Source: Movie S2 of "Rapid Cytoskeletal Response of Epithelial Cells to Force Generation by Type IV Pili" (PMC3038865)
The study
The authors ask whether mechanical force from type IV pili, the retractable surface filaments of the bacterium Neisseria gonorrhoeae, affects the cytoskeleton of human epithelial cells, and on what time scale. No bacteria are present: 2 µm latex beads coated with a pilus preparation are placed on the cell surface with laser tweezers, and the trap is stepped by ±0.5 µm at 10 Hz, so that an attached bead exerts forces of roughly 30-100 pN on the cell.

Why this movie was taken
It follows ezrin, a protein linking membrane and cytoskeleton, as a second protein alongside actin. A Hec1B epithelial cell expresses ezrin-EGFP (shown in grey, brighter where there is more of it). One pilus-coated bead is moved by the trap. Single panel, one confocal plane, 20 min from bead adhesion; clock in min:s. Each frame is a sliding average over four images (1 min), so fast changes are smoothed. Scale bar 5 µm. The bead is not marked in the frames.

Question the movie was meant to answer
Does the distribution of ezrin-EGFP in the cell change while the bead is being moved, and if so, where and when?

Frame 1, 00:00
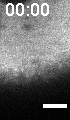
Ezrin in this Hec1B cell works as a switchable link between membrane and cytoskeleton. In the cytosol it is folded shut, its N-terminal FERM domain masked by its own tail. From other work, PIP2 binding and phosphorylation of a C-terminal threonine open it, so that it grips membrane proteins at one end and F-actin at the other, supporting microvilli and a stiff cortex. Ezrin also gathers beneath *Neisseria* microcolonies in infected epithelia, but there bacterial signalling and pilus pulling act together. Here a pilus-coated bead supplies the adhesion and the trap supplies the force, tugging ten times a second, so the experiment asks whether the cell recruits ezrin to that contact without living bacteria, and how quickly.

At adhesion, ezrin-EGFP fills the cell almost evenly, consistent with a large cytosolic pool plus cortical protein. It is modestly richer in a broad, patchy band just inside the cell margin, probably from more cortex and membrane folds there, or simply from greater cell thickness in this plane. A small ezrin-poor spot deeper in the cell may be a vesicle or other organelle excluding the protein. No compact focus or ring yet betrays the bead, so this is the baseline for any local enrichment.

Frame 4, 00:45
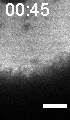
The cell has not gathered ezrin at any one spot in the first 45 s: the interior stays even, with no focus or ring. Closed ezrin diffuses through a cell in seconds, so supply is unlikely to be limiting. What is probably still missing is enough local binding sites, meaning opened ezrin with membrane partners and F-actin to hold it, although a small early gain could hide in the noise and the 1 min averaging.

The margin does change modestly. The faint fringe outside it recedes step by step, leaving a crisper, scalloped edge with ezrin still patchily rich behind it. The cell may be drawing in a thin lamella or folding up ruffles, as epithelial edges do spontaneously; a slight focus shift would look similar, so this cannot be credited to the bead. A small ezrin-poor patch just inside the margin, already faint at the start, persists, perhaps a vesicle or a dent in the surface.

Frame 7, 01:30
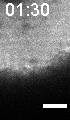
The cell still holds ezrin mostly in an even pool at 90 s, but its margin has begun to show small local concentrations. One patch about 1 µm across, bordering the ezrin-poor spot just inside the edge, strengthens by 01:15 and stays through 01:30. Another appears farther along the margin from about 01:00 and also persists. Opened ezrin may be binding membrane and F-actin there, or a fold or ruffle may simply stack more cortex into the plane. Successive frames share images, so their agreement is only weak evidence of persistence.

The neighbouring ezrin-poor spot is close to bead size, so a dent under the bead is possible, but with the bead unmarked and two separate patches, neither can yet be assigned to the pulling. No ring or strong focus has formed. The deeper ezrin-poor spot becomes fainter and more diffuse, as an organelle drifting slightly out of the plane would, which argues against a fixed structure.

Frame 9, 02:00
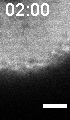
The cell is now concentrating ezrin along a stretch of its margin, rather than in one isolated patch. The patch beside the marginal ezrin-poor spot extends sideways by 02:00 into a thin, slightly curved strip 3-4 µm long, while the spot itself becomes more distinct. A strip this narrow suggests cortex-bound ezrin, because the freely diffusing pool would spread out within seconds. Opened ezrin may be binding newly assembled F-actin there, or the membrane may be folding so that two layers of cortex lie together in the plane.

An ezrin-poor pocket bordered by enriched cortex on its outer side is what an indenting bead could produce, but a vesicle or closing ruffle would look similar, and the strip does not encircle the pocket. The cell also gains a small patch farther along the margin from 01:45, near the one already there, so enrichment is not confined to a single contact. The faint outer fringe keeps receding, which fits marginal folding or retraction. The interior pool stays even.

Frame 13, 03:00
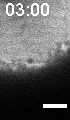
The cell is now sorting its marginal ezrin into fewer, more distinct structures. The patch farther along the margin tightens into a focus about 1.5 µm across by 02:45, while its smaller neighbour fades. Cytoplasm on the focus's inner side becomes ezrin-poor. Binding alone should not leave such a gap, because the mobile pool would refill it within seconds, so something is probably displacing cytoplasm: an indenting bead, an infolding of the membrane or local thinning. The focus could be ezrin held on F-actin, or cortex crowded into a fold.

The strip, nearly 4 µm long, holds its place and becomes more continuous. Since 02:00 and 03:00 share few source images, this persistence favours bound ezrin. The adjoining ezrin-poor spot contracts from an oval into a round core about 1 µm wide and deepens to about 0.6 of the interior level, with its surrounding rim about 2 µm across. A slice through a bead-made dent could look like this, and so could a vesicle. In the study's companion actin-EGFP movie, actin closes a ring around a similar dark spot, which favours the dent. Here the ezrin rim is bright only on the outer side, so the bead's position is still an inference.

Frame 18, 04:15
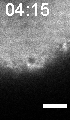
The cell is now drawing its marginal ezrin closer around the ezrin-poor spot. The strip shortens from nearly 4 to about 3 µm, and from 04:00 a compact focus brightens at one end, hard against the spot, to about 1.3 times the interior level. The strip now looks more like a partial cup on the spot's outer side. The spot itself stays put and keeps nearly the same depth and size, just over 1 µm wide, as a sustained dent under a held bead would, though a stationary vesicle could do the same. The cup is still open on its inner side. Opened ezrin may be binding F-actin or extra membrane curved around such a dent, but a contracting fold would also crowd it this way.

The margin between this site and the distant focus draws inward and loses its patches, leaving the strip on a blunt bulge. That focus narrows without gathering more area, so the two sites are diverging. The interior pool shows no clear depletion, as expected if only a small fraction is bound.

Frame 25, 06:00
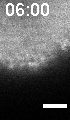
The cell keeps ezrin beside the marginal spot, but rearranges it instead of completing the cup. The compact focus at one end dims by about 05:00. By 05:45 the enrichment has regrouped into a patch about 2 µm long on the spot's outer side, slightly farther inward. Ezrin is probably unbinding and rebinding there as the actin beneath it turns over, though a shifting membrane fold could look the same.

The ezrin-poor spot holds its size until about 05:15, then shrinks and refills, and by 06:00 is only a faint notch. A vesicle leaving the plane or a dent becoming shallower would both do this, and so would cortex filling in under the bead. The companion actin movie shows a similar actin-poor spot being filled in this way, so the fading does not rule out a bead contact. A few bright specks on the spot's inner side are too close to noise to call a ring.

The distant focus loosens into a dimmer, ragged cluster, while another marginal patch strengthens on the spot's opposite side. Strong, bead-specific recruitment is therefore still not established at 6 min.

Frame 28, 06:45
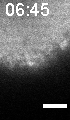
The cell is condensing its marginal ezrin at two sites rather than recruiting it along the whole edge. Beside the old ezrin-poor spot, the 2 µm patch tightens through 06:15-06:30 into a single focus about 1 µm across by 06:45, while the patch on the spot's opposite side fades. Opened ezrin may be collecting on a small F-actin cluster, or a fold may be gathering cortex into one point. The spot itself is no longer distinct: the cytoplasm or cortex has refilled it.

The distant cluster changes too, from ragged specks into a smoother knob nearly 2 µm across. It does not gain ezrin, dimming slightly as it smooths. An ezrin-poor zone opens on its inner side from 06:15 and deepens, as at 03:00, and the margin next to it draws inward. Cytoplasm is again probably being displaced or thinned there, by an infolding membrane, a retracting edge or an indenting bead. A contact there cannot be excluded, but ezrin is rising only beside the old spot, and no ring settles it.

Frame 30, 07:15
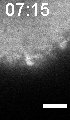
The cell is now building up ezrin at the first site, instead of only condensing what was there. The 1 µm focus broadens and a second patch forms just inward of it by 07:00. By 07:15 the two have joined into a bright limb about 2.5 µm long, reaching about 1.35 times the even interior level. A fainter arm runs from its inner end along the margin, so together they partly frame a dimmer area open to the outside. Ezrin is probably being held on a growing F-actin patch under the membrane, though a deepening fold could also crowd cortex here.

The limb lies within about 1 µm of the place where the ezrin-poor spot was, and its angle is about the right size to fit against a 2 µm bead pressed into the cell edge. Both make this site the stronger candidate for the contact. The arm is still close to noise. The distant knob does not gain similarly; it thins into a small angular outline, while the margin beside the first site recedes slightly.

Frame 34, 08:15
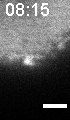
The cell keeps adding ezrin at the first site, turning the bright limb into a solid patch. It thickens steadily through 07:30-08:00, and by 08:15 it is a compact mass about 2 µm across, the strongest accumulation so far. As 07:15 and 08:15 should share almost no source images, the gain is real. Opened ezrin is probably being captured faster than it is released, on F-actin that is still growing under the membrane. The margin beside it draws in slightly, leaving the patch protruding, so crowding of cortex into a fold may contribute.

The fainter arm along the margin persists, so it was more than the noise I suspected. The patch has the scale of the bead contact and could be a cap of cortex against it, though it does not form a ring. The distant knob meanwhile dims and moves slightly inward, weakening its case as the contact. The interior pool stays largely even, which argues against a general brightening.

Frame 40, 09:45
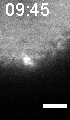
The cell is still adding ezrin at the first site and reshaping the patch as it grows. The area clearly above the interior level expands from about 2.3 to 3 µm², and its core brightens slightly, to about 1.6 times that level. A short tail points outward by 08:45-09:00, and a weaker extension reaches inward by about 09:15. By 09:45 the patch is an oblique streak about 3 µm long with a bright core nearly 2 µm across. Bound ezrin is probably following F-actin or membrane drawn out in this direction; the oscillating bead could pull it so, but a fold or small protrusion turning in the plane would look similar.

The fainter arm along the margin persists at about the same level, so the partial frame is not lost, though it still does not close. A faint fringe widens outside the margin, perhaps a thin lamella spreading or a focus shift. The distant knob thins into a narrow ridge beside its ezrin-poor zone, without comparable gain, so strong accumulation stays local.

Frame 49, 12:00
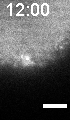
The cell now loses some of the ezrin at the first site, and redistributes the rest while its margin fills outward around it. Ezrin there in excess of the interior level falls by about a quarter after 10:00. The solid core shrinks to a focus about 1 µm across, a second small focus separates on its inner flank from about 11:00, and a dimmer body remains toward the edge, so the whole patch spans about 3 µm. The accumulation has outlasted many 1 min averaging windows, so it is a lasting local enrichment. Ezrin is probably exchanging on F-actin that is breaking up and regrowing, although shifting membrane folds could also split it.

On both sides, the faint fringe gains ezrin and the margin advances by up to about 1 µm, leaving the patch embedded rather than protruding. This favours a spreading or thickening lamella, but a focus shift remains possible. The ezrin-poor zone near the distant knob largely fills in, leaving a small marginal speck, which weakens the idea of a stable bead dent there. No ring forms at either site, and the interior pool stays even.

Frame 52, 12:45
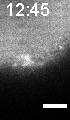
The cell is now widening its ezrin patch while largely keeping the core. The 1 µm core dims only slightly and merges with its inner neighbour, leaving a mottled patch about 2.5 µm across. Total excess ezrin at the site rises by about 15%, so this is not simply release from the core. Ezrin is probably binding newly formed F-actin around the older cluster, though more cortex coming into the plane as the margin advances would look similar.

The cell also regains marginal ezrin on both flanks: a small focus strengthens about 2.5 µm along the edge by 12:30, and a thin rim appears on the other side. Slightly ezrin-poor pockets lie behind both, so cytoplasm may be thinned or displaced there, but they are shallow and neither is ringed. The margin toward the distant site fills in and sharpens, continuing the spreading or focus shift noted at 12:00.

The distant speck elongates and brightens slightly. Ezrin therefore stays locally enriched, over a wider area, and the bead's outline is still unresolved.

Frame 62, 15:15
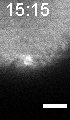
The cell keeps adding ezrin at the first site, first by widening the patch and then by rebuilding a bright core. The patch stays mottled through 13:30, becomes rounder by 14:00, and covers its largest area, about 4 µm², near 14:45. By 15:15 it has a bright core nearly 2 µm across. Excess ezrin there is about 30% higher than at 12:45. Ezrin is probably exchanging on F-actin that keeps assembling at the same place, with something anchoring it there. A bead contact would do this, although a persistent membrane fold could too.

The flanks lose ezrin meanwhile: the small focus along the edge fades by about 14:00, and a dim notch opens near its position by 15:15, leaving the core better isolated. Local retraction or displaced cytoplasm could explain the notch. The patch has a slightly dimmer centre around 13:45-14:00, but its uneven texture is too fine and noisy to call a ring around a 2 µm bead.

The distant speck also fades by about 14:00, further weakening that site as the contact. The interior pool stays even, so the enrichment remains local.

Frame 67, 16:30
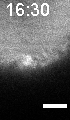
The cell is now maintaining its ezrin patch rather than building it further. The core stays at the same place on the margin, still nearly 2 µm across, but by 16:30 it is slightly softer and less intense. Since 15:15 and 16:30 should share no source images, the site has held its ezrin beyond the averaging time. Release and rebinding are probably close to balance on F-actin that keeps renewing there; a lasting membrane fold remains possible. The core's uneven texture briefly suggests a small loop around 15:30-15:45, but this is smaller than the bead and does not last.

The cell also gains a faint, short ezrin streak from about 16:15, inside the margin roughly 4 µm from the core, perhaps a ruffle or fold; it is far weaker than the core. A dim, ezrin-containing fringe extends outward from the patch, while the margin toward the distant site fills in and smooths. A thin lamella may be spreading again, or the focus may have shifted slightly. The notch on the patch's other flank persists, so that side does not recover equally. The interior pool remains even.

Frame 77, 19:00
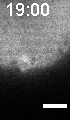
The cell is now losing ezrin from the core faster than it replaces it, so the near-balance I inferred at 16:30 did not last. The core holds until about 17:15, then dims into a mottled patch by 17:45-18:15, and by 18:45 excess ezrin at the site is less than half its 16:30 level. By 19:00 what remains is split between a short inner streak about 2 µm long, already brightening slightly, and a weaker spot at the outer tip, with a dimmer area between them. Ezrin is probably releasing as the F-actin cluster beneath it breaks up, though an unfolding membrane could look the same.

The margin also changes shape: after 17:15 its edge draws in by 0.3-0.4 µm on both sides of the patch while the tip moves slightly outward, and the notch deepens, leaving a pointed bulge a little under 1 µm high. The bead could be drawing the cortex out here, but retraction of the flanks or a focus shift would also expose such a point. The dimmer gap is not enclosed by a clear ring, and the interior pool stays even. Enrichment therefore remains local, but weaker than its peak.

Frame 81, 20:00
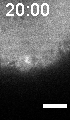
The cell is drawing its remaining ezrin into one compact focus, but it is not rebuilding the patch. The inner streak holds until about 19:30, then shortens and tightens, and by 20:00 it is a focus just over 1 µm wide. The outer spot blends into a dimmer body. The core brightens slightly while the enriched area shrinks, so excess ezrin at the site stays near 19:00 levels, under half of its 15:30 peak. Ezrin is probably concentrating on the surviving F-actin, though a refolding membrane would look similar.

The notch shrinks to a small ezrin-poor pocket and the pointed bulge becomes blunter, so the point was not a stable tether drawn out by the bead; local spreading or a focus shift could have erased it. Another shallow ezrin-poor pocket lies against the focus, close to the early spot's position, perhaps a slice of a dent, but its rim is incomplete.

Over 20 min, the cell built one lasting, fluctuating ezrin enrichment, clearest from about 7-8 min, above an even pool. A bead contact is the likeliest anchor, but without a visible bead or an unpulled control, this movie cannot assign it to force.

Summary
Ezrin switches between a folded, mobile cytosolic form and an opened form that, from other work, links membrane proteins to F-actin. A local rise therefore probably means that binding sites have formed there, or that folded membrane is holding more cortex in the plane. At 00:00 this Hec1B cell holds ezrin in a nearly even pool, slightly richer near its margin. By 03:00 it has a thin strip beside a round ezrin-poor spot, and a separate focus about 7 µm away along the edge. The spot refills by about 06:00. Near its position, ezrin condenses by 06:45, forms a bright limb by 07:15 and a compact 2 µm mass by 08:15. The cell enlarges this enrichment to about 10:00, loses about a quarter of the excess by 12:00, then builds it to its largest around 15:00-15:30. It falls to less than half of that by 18:45, and at 20:00 the remainder tightens into a small focus without recovering. The distant focus dwindles to a faint patch. The interior stays spatially even and its level falls by less than a tenth, as expected if only a small fraction of the ezrin is bound.

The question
Yes, ezrin-EGFP changes its distribution while the bead is being moved. It goes from nearly even (00:00) to one lasting, local enrichment 1-3 µm across at the cell margin. Weak marginal structures appear from about 01:30-03:00; clear accumulation begins around 07:00 (07:15, 08:15), peaks near 15:00-15:30 (15:15) at about 1.6 times the interior level, and persists, reduced, to 20:00 (19:00, 20:00). The movie answers "whether" and "when" well, though averaging blurs onset by about a minute. It answers "where" only partly: the bead is unmarked and no closed ezrin ring outlines it. The study's companion actin movie strengthens the case for this site: in another cell, actin also borders a dark spot near the margin from about 03:00, closes a ring about 2 µm across around it by 06:00-07:00, and fills it in by about 08:00. Neither movie includes a held, unpulled bead, so the change cannot be attributed to force.

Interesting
1. The amount of ezrin at one site rises and falls over minutes (10:00, 12:00, 15:30, 18:45). Ezrin's activating phosphorylation also turns over within minutes [PMC5400502], so cycles of ezrin opening and actin assembly around a stable anchor could do this. The final fall is fairly certain, the earlier dip less so because the margin moved at the same time; the mechanism is a guess and focus drift could contribute. Test: image ezrin and F-actin together in z-stacks, with ezrin FRAP and actin inhibitors.

2. A round, roughly 1 µm ezrin-poor spot, with a rim about 2 µm across, precedes the accumulation at nearly the same place (03:00, then 07:15). The similar sequence in the actin movie favours a dent at the bead contact over a passing vesicle, but the ezrin rim is bright only on its outer side. The overlap is clear; the identity is likely, not proven. Test: add a membrane dye and fluid tracer, with the bead visible.

3. A second marginal focus is initially the brighter one (01:30-03:00), yet fades to the interior level by about 09:00 without lasting growth. It may be a spontaneous ruffle, which would mean that early foci are not specific to the bead and persistence is the better criterion. Confidence is moderate. Test: compare focus lifetimes in cells without beads, with unpulled beads and with pilus-free beads.

